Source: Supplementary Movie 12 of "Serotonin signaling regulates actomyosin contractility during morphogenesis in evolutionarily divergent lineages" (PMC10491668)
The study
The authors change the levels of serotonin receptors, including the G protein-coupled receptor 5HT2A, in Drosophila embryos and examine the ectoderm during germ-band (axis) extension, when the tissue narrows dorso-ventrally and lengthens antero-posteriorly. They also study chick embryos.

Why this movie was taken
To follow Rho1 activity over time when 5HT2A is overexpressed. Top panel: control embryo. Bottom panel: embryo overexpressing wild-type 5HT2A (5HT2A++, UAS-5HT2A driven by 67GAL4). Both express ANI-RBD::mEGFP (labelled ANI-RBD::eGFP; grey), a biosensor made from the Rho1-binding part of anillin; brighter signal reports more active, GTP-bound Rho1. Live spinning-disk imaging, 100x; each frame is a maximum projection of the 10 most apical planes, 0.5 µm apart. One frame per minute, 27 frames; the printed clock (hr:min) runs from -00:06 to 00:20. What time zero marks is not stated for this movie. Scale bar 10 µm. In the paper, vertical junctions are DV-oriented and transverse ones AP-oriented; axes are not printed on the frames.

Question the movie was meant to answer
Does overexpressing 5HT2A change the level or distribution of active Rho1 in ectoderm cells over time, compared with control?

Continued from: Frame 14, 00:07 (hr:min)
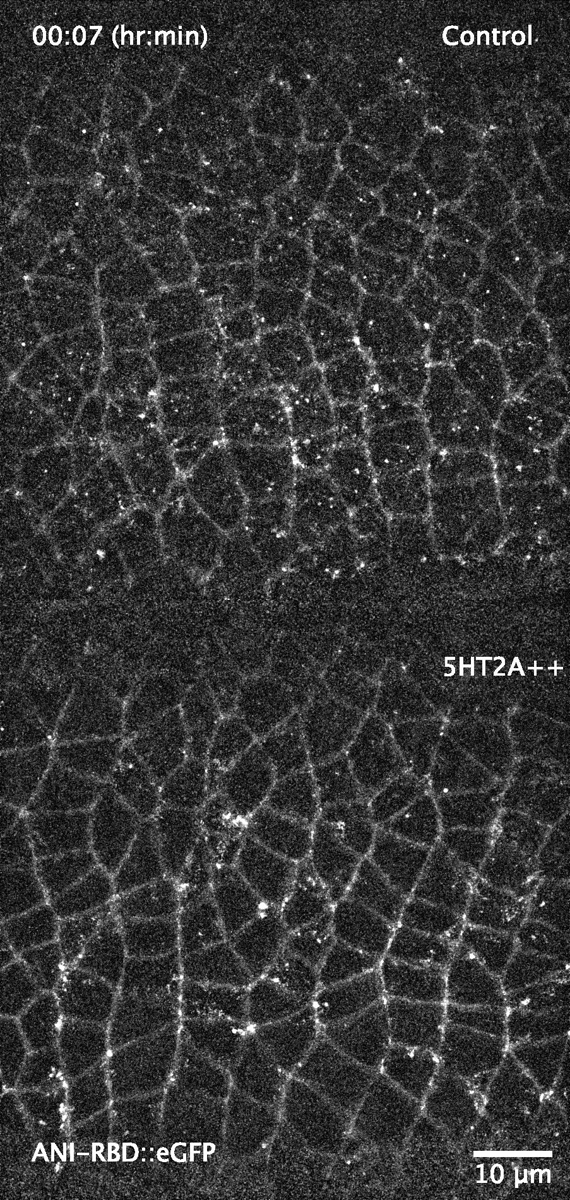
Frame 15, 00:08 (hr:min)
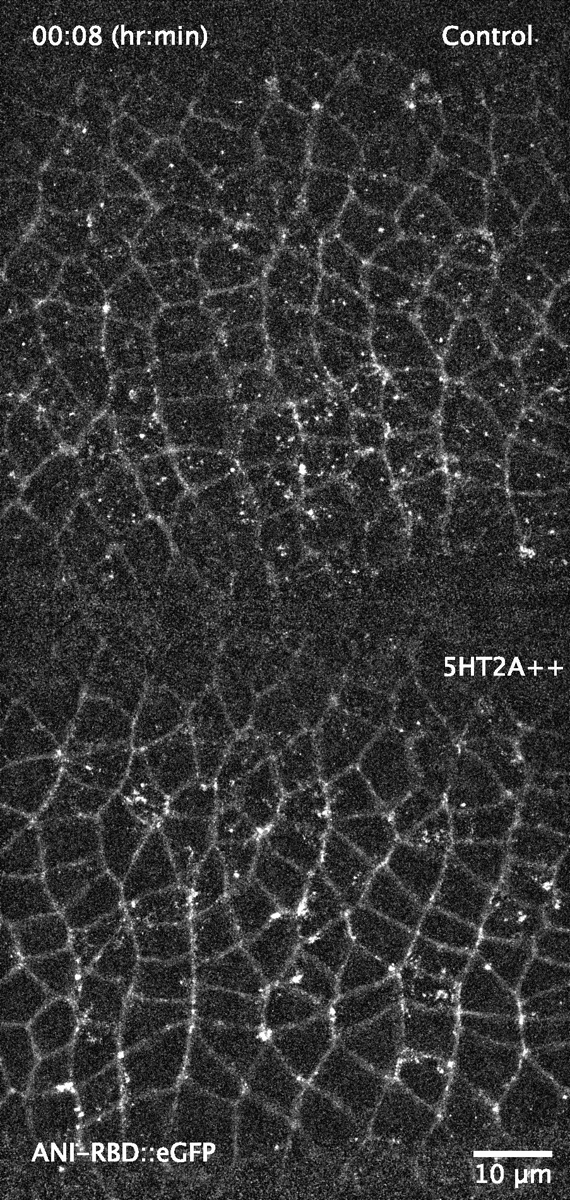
In the 5HT2A++ embryo, active Rho1 is condensing at junctions while new medial pulses start elsewhere. In the middle columns, one dotted vertical stretch becomes a dense clump as foci over the abutting apex fade, and scattered foci in cells below gather into compact clumps. Some lie on transverse edges or vertices, so coalescence need not favour vertical junctions. Flow or renewed local activation could produce this.

Three cells in separate columns gain medial clusters where their apices were nearly empty a minute earlier, so extra receptor does not abolish medial activation. Nearby, sensor spreads along both a vertical and a transverse edge of one cell. Any junction shortening is under about 1 µm, too small to call. The columns now mostly shift together, by about 1.5 µm along AP, with little extra spreading and no neighbour exchange.

In the control, the intense vertical chain breaks into spots while foci multiply over adjacent apices, consistent with its more medial bias, although aligned vertical junctions persist.

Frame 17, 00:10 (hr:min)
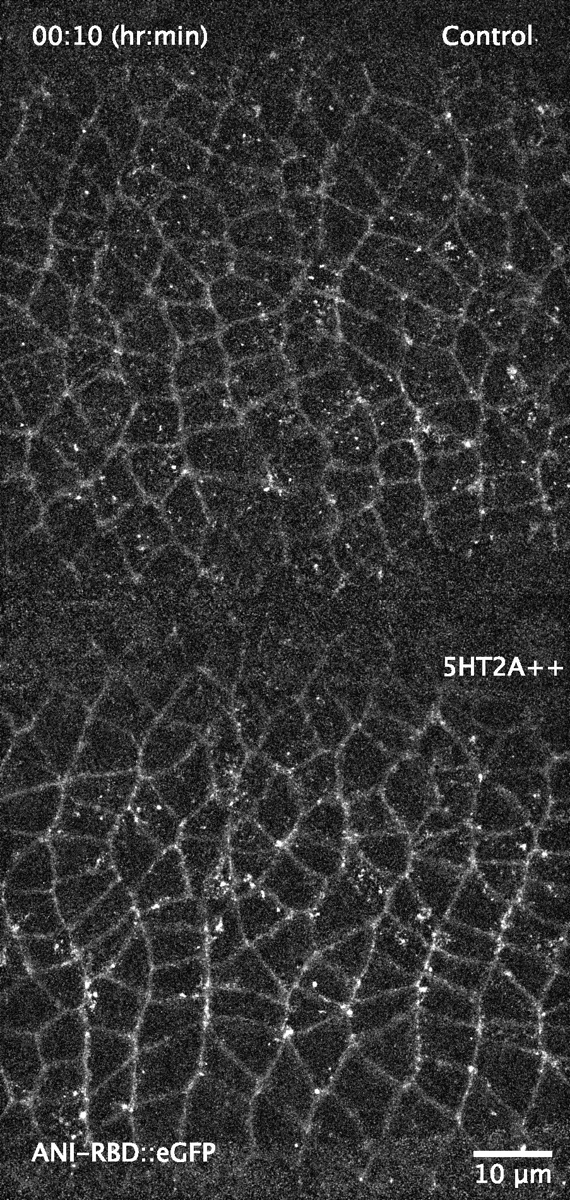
Active Rho1 in the 5HT2A++ embryo is short-lived on apices and transverse edges but persists on vertical junctions. One medial cluster condenses into two dense clumps within a minute and has largely dispersed by the next, much as a medial pulse gathers and decays. The cell that had sensor along both a vertical and a transverse edge loses the transverse signal, while its vertical cable becomes beaded and more heavily loaded. New granular patches meanwhile appear over other apices.

Two vertical junctions are shortening. The one that took up a dense clump at 00:06 goes from about 6.3 to 5 µm in these two minutes, having measured nearly 8 µm at 00:05, while the opposite side of its cell lengthens; this is local contraction beyond the tissue's convergence. In the middle columns, a junction with a persistent bright clump at its lower vertex shortens by 1 to 2 µm. Either could be the first step of intercalation, but no new junction or neighbour exchange is visible. The columns mostly drift together, by about 1.5 to 3 µm along AP.

In the control, a cluster of medial foci persists for a minute, then thins. A few vertical stretches stay loaded, but its outlines grow fainter, perhaps partly through focus.

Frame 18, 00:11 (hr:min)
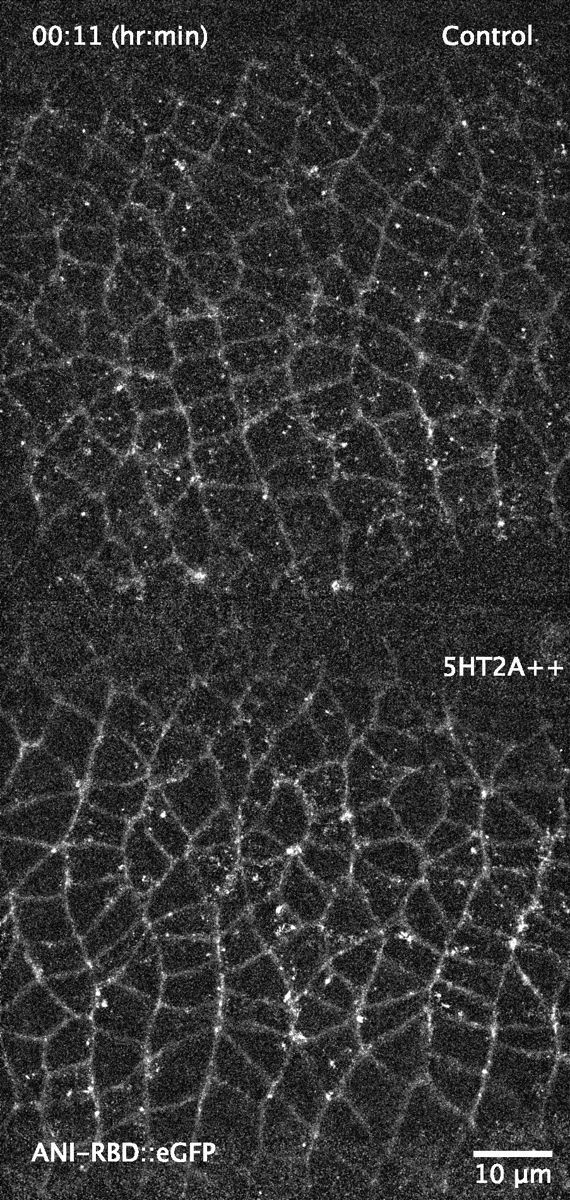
In the 5HT2A++ embryo, active Rho1 is spreading along a vertical junction in the middle columns. A minute ago the sensor was concentrated at one vertex. Now it also forms a clump at the opposite end, with granules between, although the two ends draw no clearly closer. Loading therefore again comes without immediate shortening, and the collapse suspected around this clump is not confirmed.

Nearby, a chain of foci in one cell becomes a dense clump plus a granular patch, consistent with actomyosin-driven coalescence or a renewed local pulse. Another medial cluster persists and granular signal appears in the adjoining apex. The clump on a transverse edge shrinks to a faint spot, whereas a neighbouring vertical cable stays loaded. Vertical persistence is not absolute, since the heavily beaded cable further along partly unloads while one beyond it gains dense granular signal. The columns drift together by about 1.5 µm along AP, without neighbour exchange.

In the control, several medial clusters disperse, leaving sparse puncta and a few clumped vertical junctions.

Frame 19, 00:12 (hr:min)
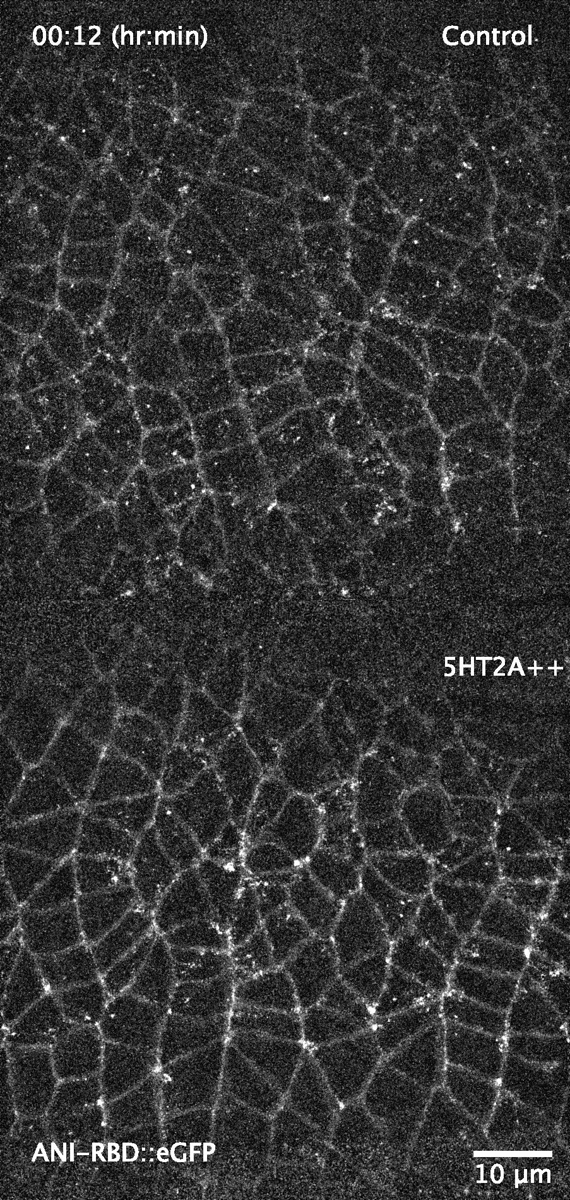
Active Rho1 in the 5HT2A++ embryo is moving onto the straight cable of the middle columns. Dense clumps and granules appear within a minute along roughly 25 µm of it and on the apices beside it, nearly doubling the brightly loaded area there. Several stacked cells and their vertices contribute, so a shared activation seems to be starting.

One column further along AP, the junction that carried clumps at both ends loses the upper one and the granules between, becoming a thin line with a dense lower vertex. Its length is essentially unchanged, so loading has again passed without collapse. Medial clusters thin in some nearby cells. One transverse edge acquires granular foci leading to a cable vertex, which could reflect local activation or cortical flow. Toward the adjacent columns, a formerly granular vertical stretch becomes more continuously loaded. Columns drift about 1 to 2 µm along AP, with no clear neighbour exchange.

Control cells renew medial activity locally: foci cluster over apices beside a vertical junction that remains loaded, and another cluster appears at a distant junction. This supports recurrent, cell-by-cell pulses in both embryos.

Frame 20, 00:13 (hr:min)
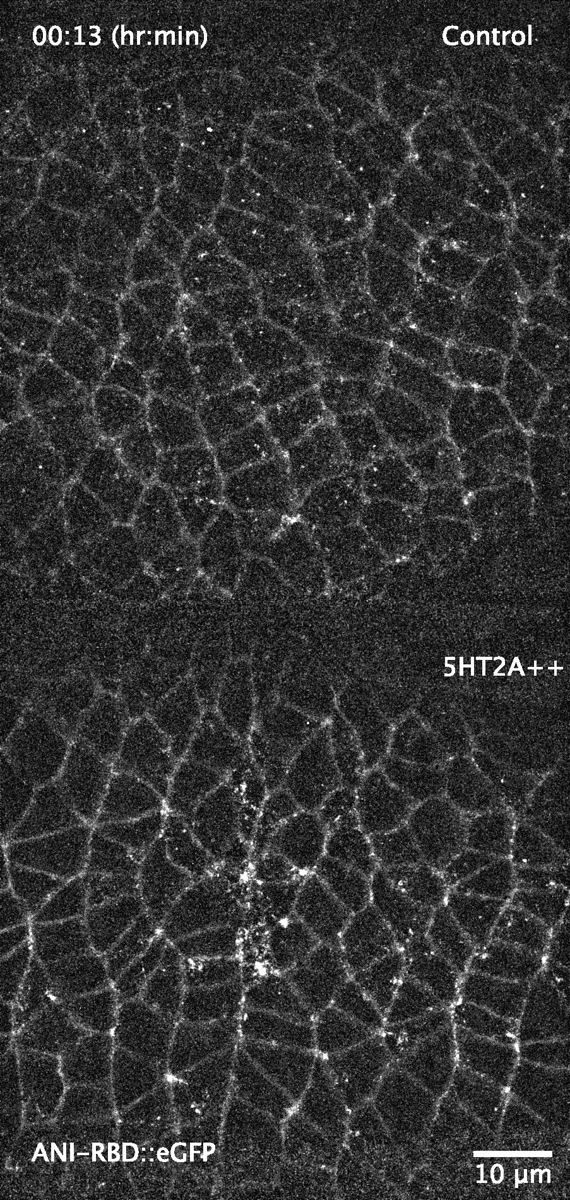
Active Rho1 flares further across several stacked cells of the middle columns in the 5HT2A++ embryo. At 00:12 sensor formed separate clumps and granules along their shared vertical cable; within a minute dense foci straddle it for roughly 25 µm, spilling well onto abutting apices, and a new clump marks a nearby vertex. Cells a column or two away stay dark with sharp outlines, so focus is an unlikely cause. Neighbours probably activated Rho1 together, perhaps coupled through tension along the cable, or one cell's pulse may overlap another's by chance. Medial and junctional pools rise together here, so extra receptor does not keep Rho1 at junctions.

Further along AP, the paired vertex clumps and transverse foci weaken while a vertical cable stays loaded. Columns drift together by about 1.5 µm, without clear neighbour exchange.

In the control, the large medial cluster disperses and its loaded junction dims, while one vertex clump grows and a different apex gains foci, so its pulses remain local.

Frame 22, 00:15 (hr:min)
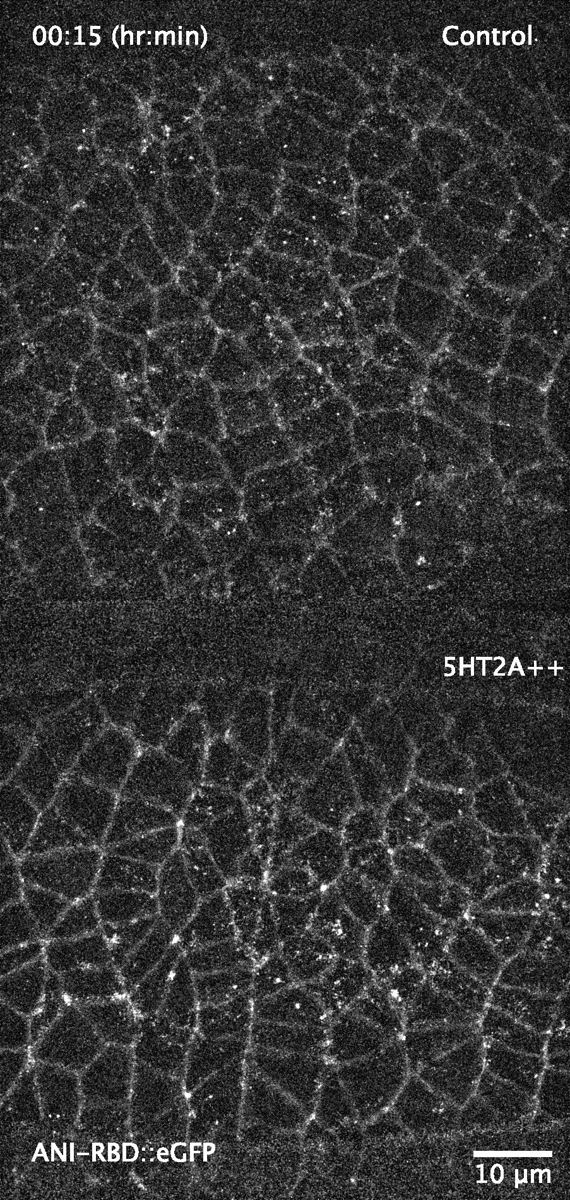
In the 5HT2A++ embryo, the shared Rho1 flare condenses onto the middle cable and then decays, while activation shifts to other columns. The broad band of foci over abutting apices first narrows into a few dense clumps along the cable; a minute later the clumps are mostly gone, leaving sparse granules. This order fits medial foci coalescing at a junction, although faster medial decay would look alike. The cable does not clearly collapse, so even this large burst does not obviously drive intercalation.

As the flare wanes, cells one to three columns further along AP gain clustered foci, some on transverse edges. By 00:15 granules spread over several apices there, with intense clumps beside a vertex. Mechanical coupling could relay activity, but independent pulses are equally possible. Elsewhere, a transverse edge links two loaded vertices, again breaking strict polarity.

In the control, a cable-like alignment at 00:14 gives way to more widespread apical foci, still mostly weaker. Shifting focus may contribute.

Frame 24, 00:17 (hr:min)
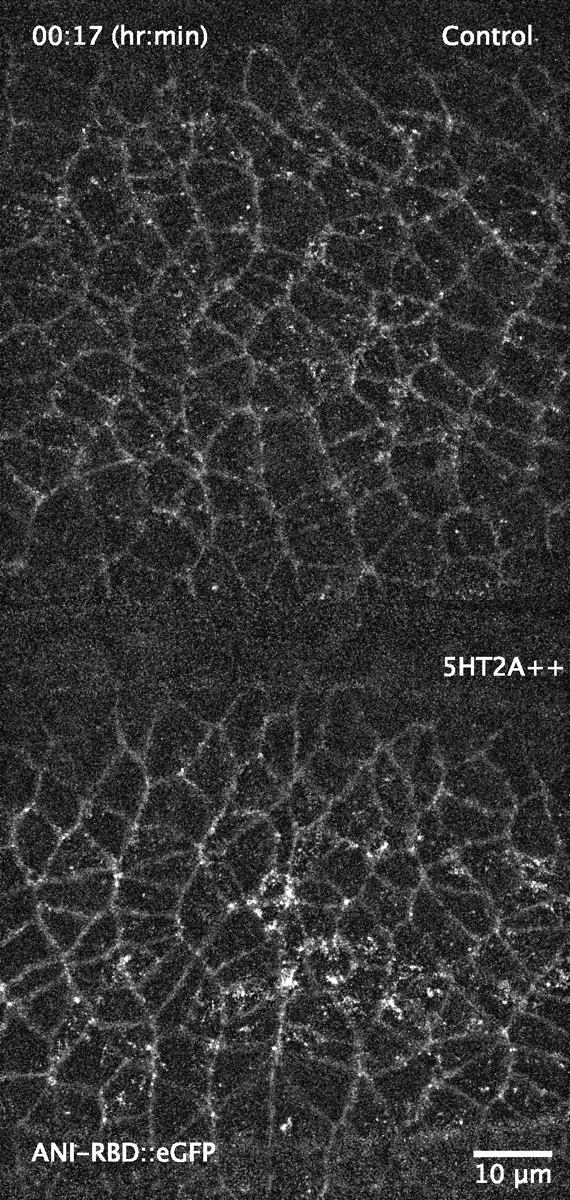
In the 5HT2A++ embryo, the middle cable reactivates Rho1 after its lull, and activation then spreads across several neighbouring columns. At 00:16 dense foci load a vertex, a stretch of the cable and the apices beside it. By 00:17 clumps border one small apex and surround another, while granular patches cover several cells over roughly 20 µm along AP. The brightly loaded area around the cable doubles in two minutes, exceeding the burst at 00:13. Medial, vertical and transverse pools now rise together, so extra receptor does not confine Rho1 to vertical junctions. The recurrence suggests a locally excitable group of cells; mechanical coupling or overlapping pulses could synchronize them.

Wedge-shaped cells beside the cable become heavily loaded at their edges. By 00:17 foci cover their tips, so whether they contract cannot be read from their outlines, and no completed neighbour exchange is visible.

Control foci turn over in smaller, weaker clusters, with modestly loaded junctions; focal shifts make finer comparisons uncertain.

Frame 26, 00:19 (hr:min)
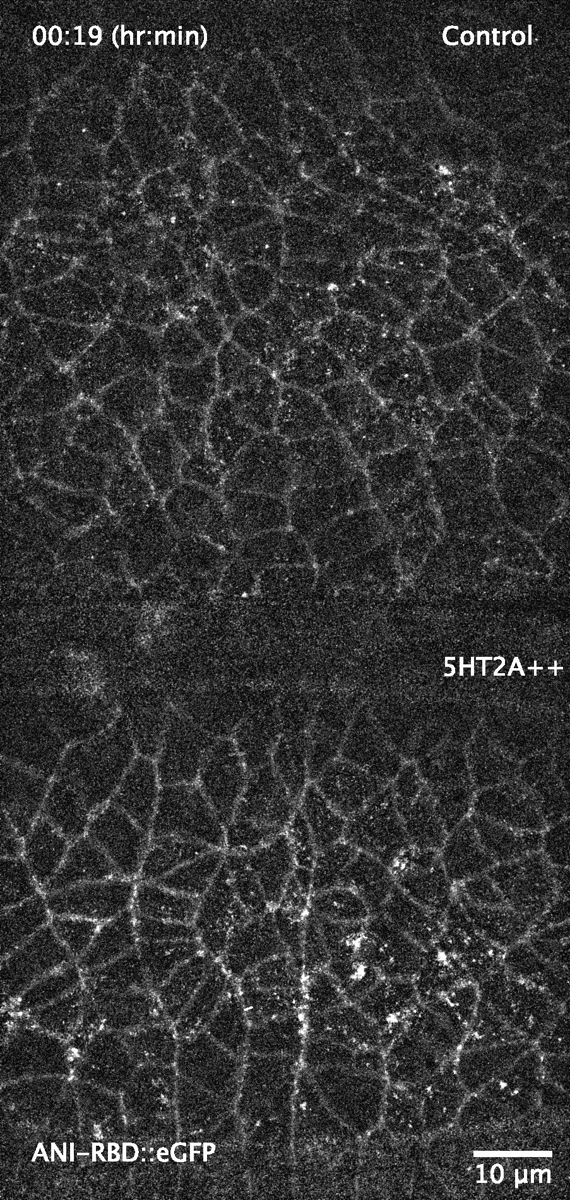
In the 5HT2A++ embryo, active Rho1 resolves from a diffuse multicellular burst into a loaded vertical cable plus a few compact medial pools. Along the middle cable, sensor spreads from separate clumps into a nearly continuous, straight line over about 15 µm, while granules over neighbouring apices largely clear. The rings of foci around two small apices break up. One or two cells further along AP, medial sensor persists as dense clumps clear of any junction, so coalescence can occur within an apex as well as at its edge. Flow onto the cable could contribute, but clearing of medial Rho1-GTP alongside fresh junctional loading would look similar.

The cable gains sensor without clear shortening. As the foci clear, the wedge-shaped cells beside it reappear with their tips in place, still spanning about 7 µm along DV, so the burst did not visibly shrink them or expel them from the cable. The columns move by about 2 to 4 µm along AP, the most in the direction of drift, so they still spread slightly, without a clear neighbour exchange.

In the control, a modest vertical alignment at 00:18 weakens as small apical foci scatter; its activation stays weaker.

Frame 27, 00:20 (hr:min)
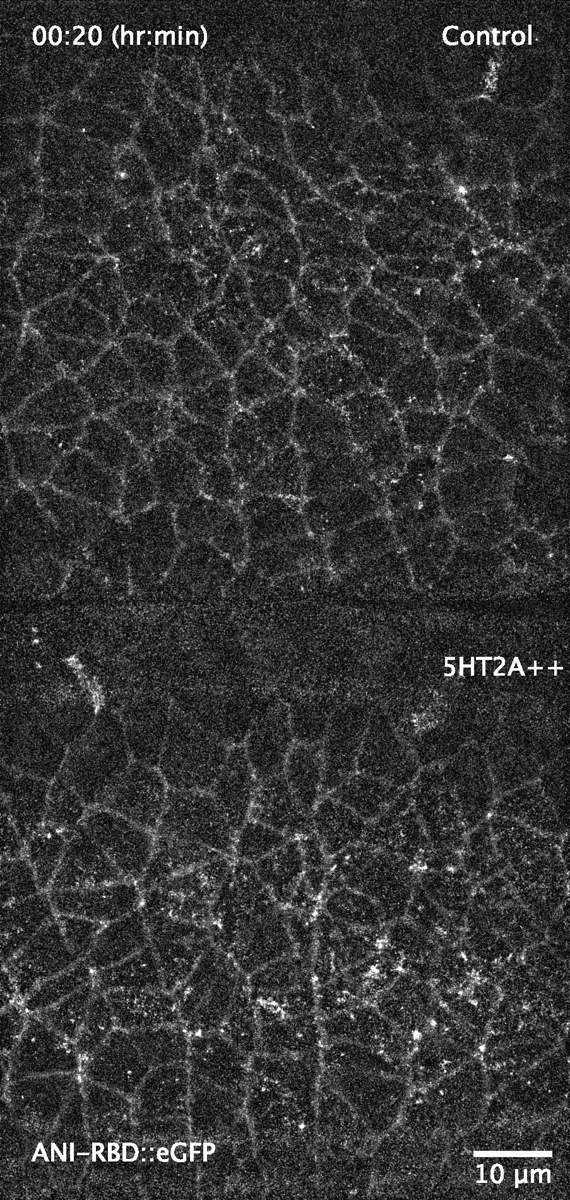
In the 5HT2A++ embryo, active Rho1 leaves the middle cable within a minute. The nearly continuous loaded line falls back to a thin junction with a few spots and a clump toward its upper vertex, still without clear shortening. Vertical loading here thus recurs rather than persists, perhaps through repeated GTP loading and hydrolysis. In the adjacent column, a compact medial cluster appears over a sparse apex, while the dense medial pools beyond the cable break into smaller clumps. The columns spread again along AP, by about 1 µm at one side of the field and nearly 3 µm at the other, with neighbours retained.

Control cells form a clearer, mostly evenly outlined network with modest foci. A dense band at the edge of each tissue could be a local pulse or a dividing cell's contractile ring; in 5HT2A++ it sharpens from a diffuse patch present a minute earlier, so it may partly be coming into focus.

Overall, the 5HT2A++ embryo keeps active Rho1 high after the control has declined, on vertical and transverse junctions and in medial pools. Vertical junctions are now only about 5% brighter than transverse ones in both embryos, so the early bias has largely gone. Extra receptor probably amplifies or prolongs existing pulses. One embryo each cannot settle this, and the recorded bursts did not clearly complete intercalation.

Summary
Ectoderm cells activate Rho1 in pulses over their apices and at their junctions; from other work, this drives myosin II to shrink vertical junctions and intercalate cells. At -00:06, 5HT2A++ cells already carry more active Rho1, most clearly along vertical cables, while control cells are faintly outlined and many are stretched along DV. The control then climbs to a peak near 00:03, with clustered medial foci beside loaded vertical junctions, before declining to weaker local pulses.

In 5HT2A++ the strongest cable stays loaded until about 00:06, though unevenly. Medial activity grows later: stacked cells flare together at 00:12-00:13, the flare decays by 00:15, and activity spreads again at 00:16-00:17. A cable reloads at 00:19 and unloads by 00:20. Both tissues narrow along DV and spread along AP at similar rates, largely by cell stretching where cells could be followed. I could not follow any neighbour exchange to completion.

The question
Partly. The clearest difference is level over time. Brightly loaded area in 5HT2A++ rises early, to about 5% of the field by -00:01, and stays near 5 to 6% until a slight fall at the end. The control starts near zero, matches it at about 00:03 (5%), then falls to about 2% by 00:13. Distribution differs less. At -00:06 vertical junctions exceed transverse ones by 30 to 38% in both embryos. From 00:00 to 00:13 the bias stays at roughly 20 to 40% in 5HT2A++ but slips from about 20% to under 10% in the control; both are near 5% at 00:20. Medial Rho1 also rises in 5HT2A++, especially at 00:13 and 00:17, so the effect is not confined to junctions. With one embryo each, shifting focus in the control and no reference for sensor level or stage, the movie suggests stronger, longer activation but cannot establish it. Another control, in Supplementary Movie 11, is already bright with vertical cables at -00:05, showing how much controls can vary, although its display scale may differ.

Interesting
Stacked 5HT2A++ cells activate Rho1 together over about 25 µm at 00:13, and neighbouring columns do so at 00:17. Both bursts centre on one straight cable that can be followed from early in the movie. It could be a parasegment boundary, which in other work enriches myosin and straightens during extension (PMC4915814). Tension or a diffusible signal could couple the pulses. The bursts are clear, but coupling and boundary identity are uncertain. A segmental marker, and faster imaging with cross-correlation before and after laser-cutting the cable, would test this.

Loading and shortening are only loosely linked. One loaded vertical junction shortens from about 8 to 5 µm between 00:05 and 00:10, twice the tissue's own narrowing, yet others load heavily without shortening (00:11, 00:13, 00:19). On the strongest cable, cells shorten equally on their less loaded side. Rho1 may sometimes resist tension, or shortening may need sustained myosin. I am moderately sure. Imaging myosin and E-cadherin with the sensor, plus junction ablation, would separate these.

At 00:20, a dense, isolated band appears near the edge of each tissue. It could be a contractile ring, since anillin binds Rho1 in cytokinesis, implying that division begins as the tissue remodels. I am unsure, because the bands could be local pulses coming into focus. A histone marker and a longer recording would settle it.

